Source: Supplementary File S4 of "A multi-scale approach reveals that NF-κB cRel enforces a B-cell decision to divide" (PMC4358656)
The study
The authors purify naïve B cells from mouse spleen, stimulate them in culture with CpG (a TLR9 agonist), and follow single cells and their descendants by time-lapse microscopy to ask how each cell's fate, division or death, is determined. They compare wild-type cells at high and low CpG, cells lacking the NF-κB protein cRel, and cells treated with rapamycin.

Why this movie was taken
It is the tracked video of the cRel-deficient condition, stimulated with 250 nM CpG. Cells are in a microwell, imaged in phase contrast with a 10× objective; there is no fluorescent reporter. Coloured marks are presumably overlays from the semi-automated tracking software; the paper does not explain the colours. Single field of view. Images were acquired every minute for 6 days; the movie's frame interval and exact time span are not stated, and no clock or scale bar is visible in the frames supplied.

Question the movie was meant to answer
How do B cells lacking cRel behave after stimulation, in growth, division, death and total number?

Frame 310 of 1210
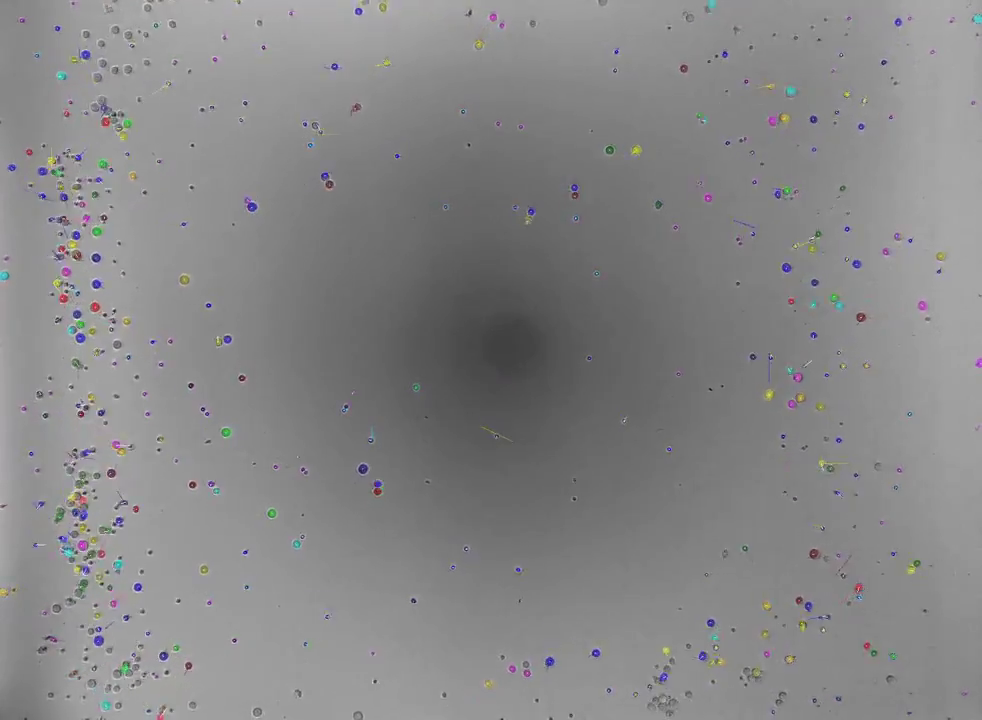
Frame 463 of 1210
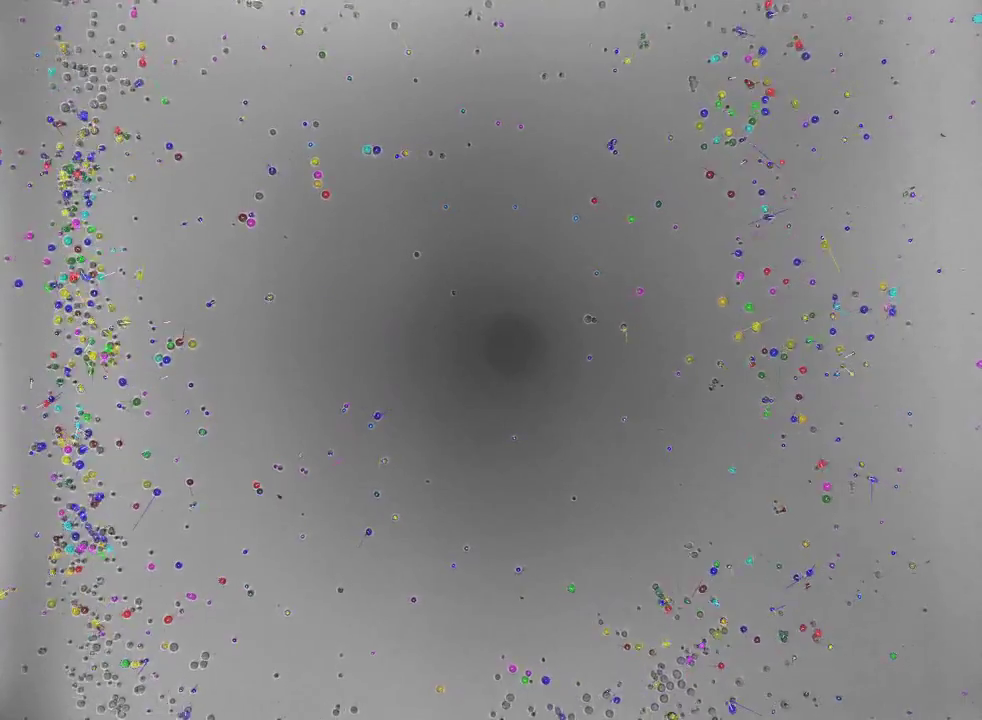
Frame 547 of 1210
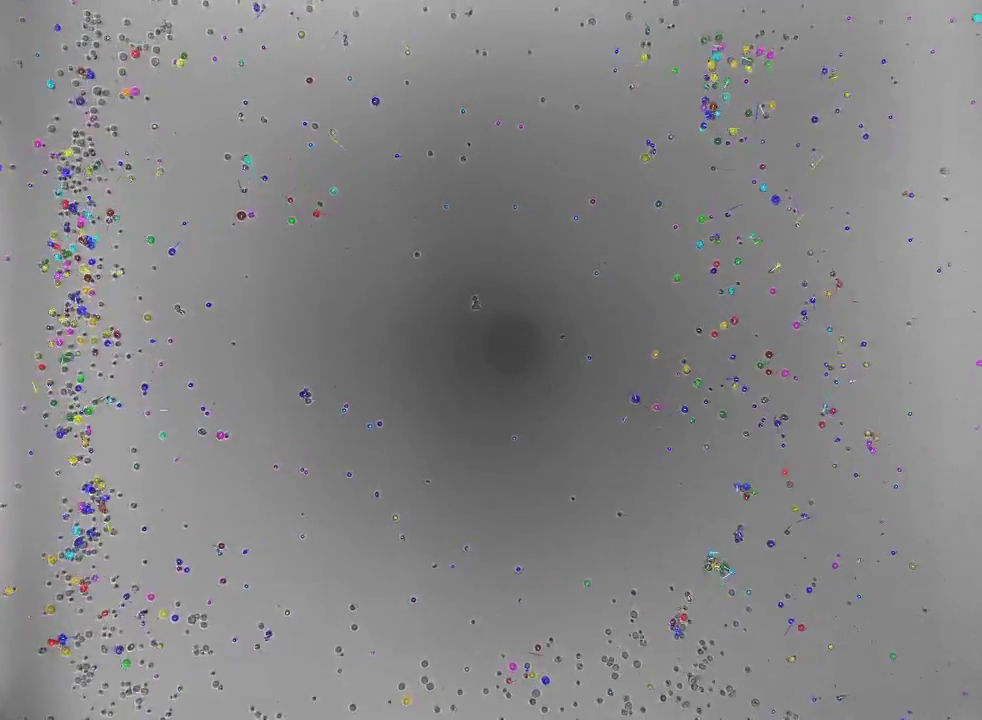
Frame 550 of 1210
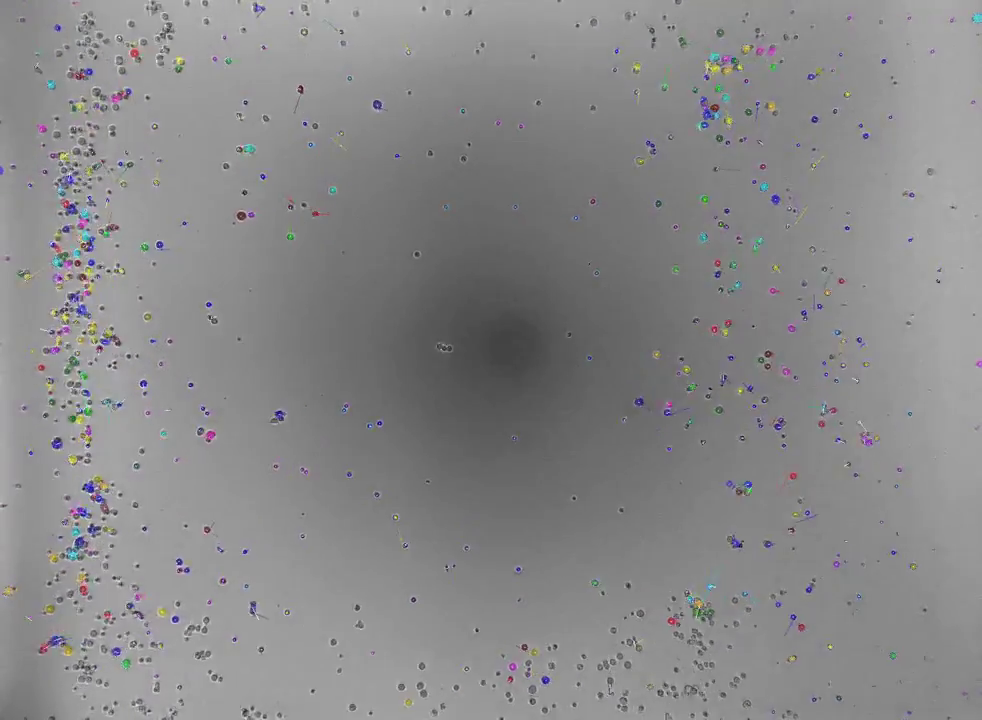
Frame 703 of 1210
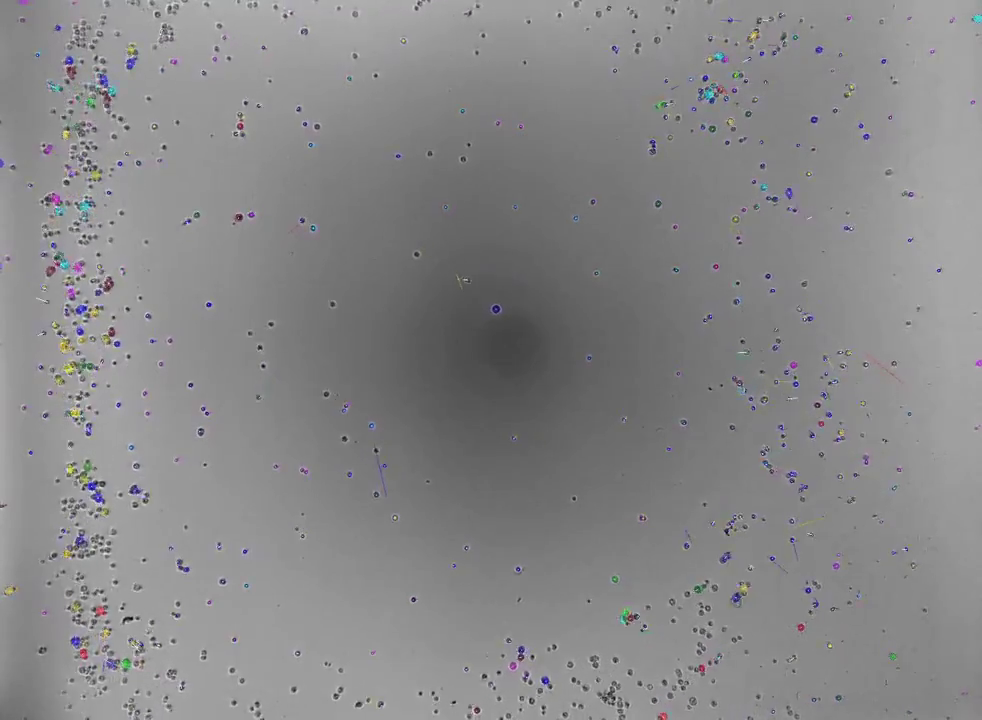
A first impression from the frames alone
A blast stays large for about a day without dividing, then breaks up, after its sister has divided. Seen, from the tracked notes: two sisters born near 51 hours on the assumed six-day scale differ. One divides about 11 hours later; the other stays large for about 25 hours, then becomes lobed and shrinks. Established: sister lymphocytes usually have correlated fates and division times. Inference: this cell may have grown but stalled before mitosis (a checkpoint or failed G2/M), with death following the arrest. A simple race in which death arrives early fits less well, because it had more than twice its sister's time to divide.

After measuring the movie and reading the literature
One sister divides; the other stalls, then dies
In one pair of sister B cells lacking cRel, one cell divided while the other grew, did not divide, stayed large for about a day and died; a similar 'failed division' has been described before, and wild-type cells in this paper's movies can also stay large and undivided for a day or more before dying.

What could not be tested comes first. These movies carry no marker of DNA, cell-cycle phase or caspase, and I did not count every discordant sister pair in any of them. So neither a checkpoint nor a role for cRel is tested here.

What is seen is one pair. A cRel-deficient cell divides between frames 430 and 433. One daughter divides again between 526 and 529. The other remains one round cell to 640, is lobed at 649-655 and shrunken by 658. It lived undivided about 2.2 times its sister's cycle, roughly 26 h against 11 h if the file spans six days. There is no second daughter and no label swap.

Its radius rose from 3.65 to about 4.3 px by frame 505, as its sister's did, then changed little (4.2-4.5). A coarser measure shows a slight later rise, so growth slowed and may not have stopped. It was never seen at the mother's 5.2 or the sister's 4.9 px. The cell therefore grew, missed a division and died late. Stopping in any phase, or a long cycle cut short by death, would look the same.

Wild-type cells weaken a link with cRel. One filter passed 9 tracks in the cRel-deficient movie, of which this cell is the only clear case. At least 4 of 14 viewed in wild type at 250 nM and 3 of 7 at 10 nM also stay large, undivided, and then collapse; none passed under rapamycin. Detection differs between movies, so these are not rates. What did not recur is a sister that divides: in three pairs elsewhere, one only a probable pair, the sisters agreed in not dividing. In the best wild-type pair both stayed undivided and collapsed near 919-922 and 952-961; in the low-CpG pair the sister shrank from 622.

The source paper plots the parts. About 40% of generation-0 growers die without cRel against 12% in wild type (Fig 6G); dying founders that had grown rise from about 0.08 to 0.31 (Fig 7); wild-type sisters differ in about 0-16% of pairs (S4). I found no description of this pair or of a plateau after a sister's division in the text, methods, review file and figures opened. The nearest paper, PMC3880260, already calls this growth pattern a 'failed division', timed to the sibling's division.

What remains is a single further example of a known kind, in cRel-deficient cells, with a measured duration. It is real, and of low interest unless all sister pairs are counted in both genotypes.

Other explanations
1. Failed or blocked G2/M (first reader's idea), 0.25. For: near the sister's interphase size; growth slowed around the sister's division, the sign PMC3880260 uses for 'failed divisions'. Against: never at the mother's 5.2 px or the sister's 4.9 px pre-division radius; no mitotic figure can be resolved; the timing of the slowing is loose. 2. Race with a very long division time, death first, 0.18. For: the source paper argues for a biased race revealed by cRel loss. Against: the sister divided at about 0.45 of this cell's life, and wild-type sister division times correlate, R2 0.74. One censored cell cannot exclude it. 3. Death set off by contact with the passing green cell (about 595-646, collapse follows), 0.05: does not explain the missed division. 4. Unseen division or swapped track, 0.02: followed at every third frame at birth, at the sister's division and through collapse; one object, one label.

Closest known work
Nearest: PMC3880260 (opened, passages). Tracked B lymphocytes; some dying cells grew fast and then slowly, the change coinciding with the sibling's division, called 'failed divisions'; one plotted lineage divides while the other fails to divide and grows on more slowly. Same: sister divides, growth slows, cell dies undivided. What is left as new: a single example in cRel-deficient CpG-stimulated cells, with about a day between birth and collapse (genotype and stimulus of that study were not seen in the passages). PMC4358656 (source, opened): more growers die without cRel; wild-type sisters mostly agree. PMC6139340 (opened, passages): sibling B cells with competing timed fates; asymmetric siblings reported, no stalled large cell in the passages read. PMC3907503 (title and opening only): mitogen-activated B cells show Chk2-dependent G1/S arrest; a possible mechanism, untested here. PMC2880079 (opening only): familial correlations in lymphocytes.

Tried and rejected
Label-saturation area failed on the dark maroon label. Halo-peak radius is coarse but shows a small late rise, reported above. The prints of a check did not come back and are not used. Residence screen in all four movies recovered the known cell as track 433-751; detection totals differ about fourfold (main 66,213, about 17,000 in two others), and many tracks are corpses, clusters or founders, so the counts are not rates. Main (776,200) rejected: radius falls from 4.2 to 2.7-3.0 px from frame 607. Wild-type (747,535) not counted: birth and end unclear. My earlier count of 2 wild-type and 2 low-CpG cells was from a hand-picked list and is replaced by the uniform filter. The earlier statement that the wild-type sister was followed only to 787 is replaced by its collapse at 952-961.

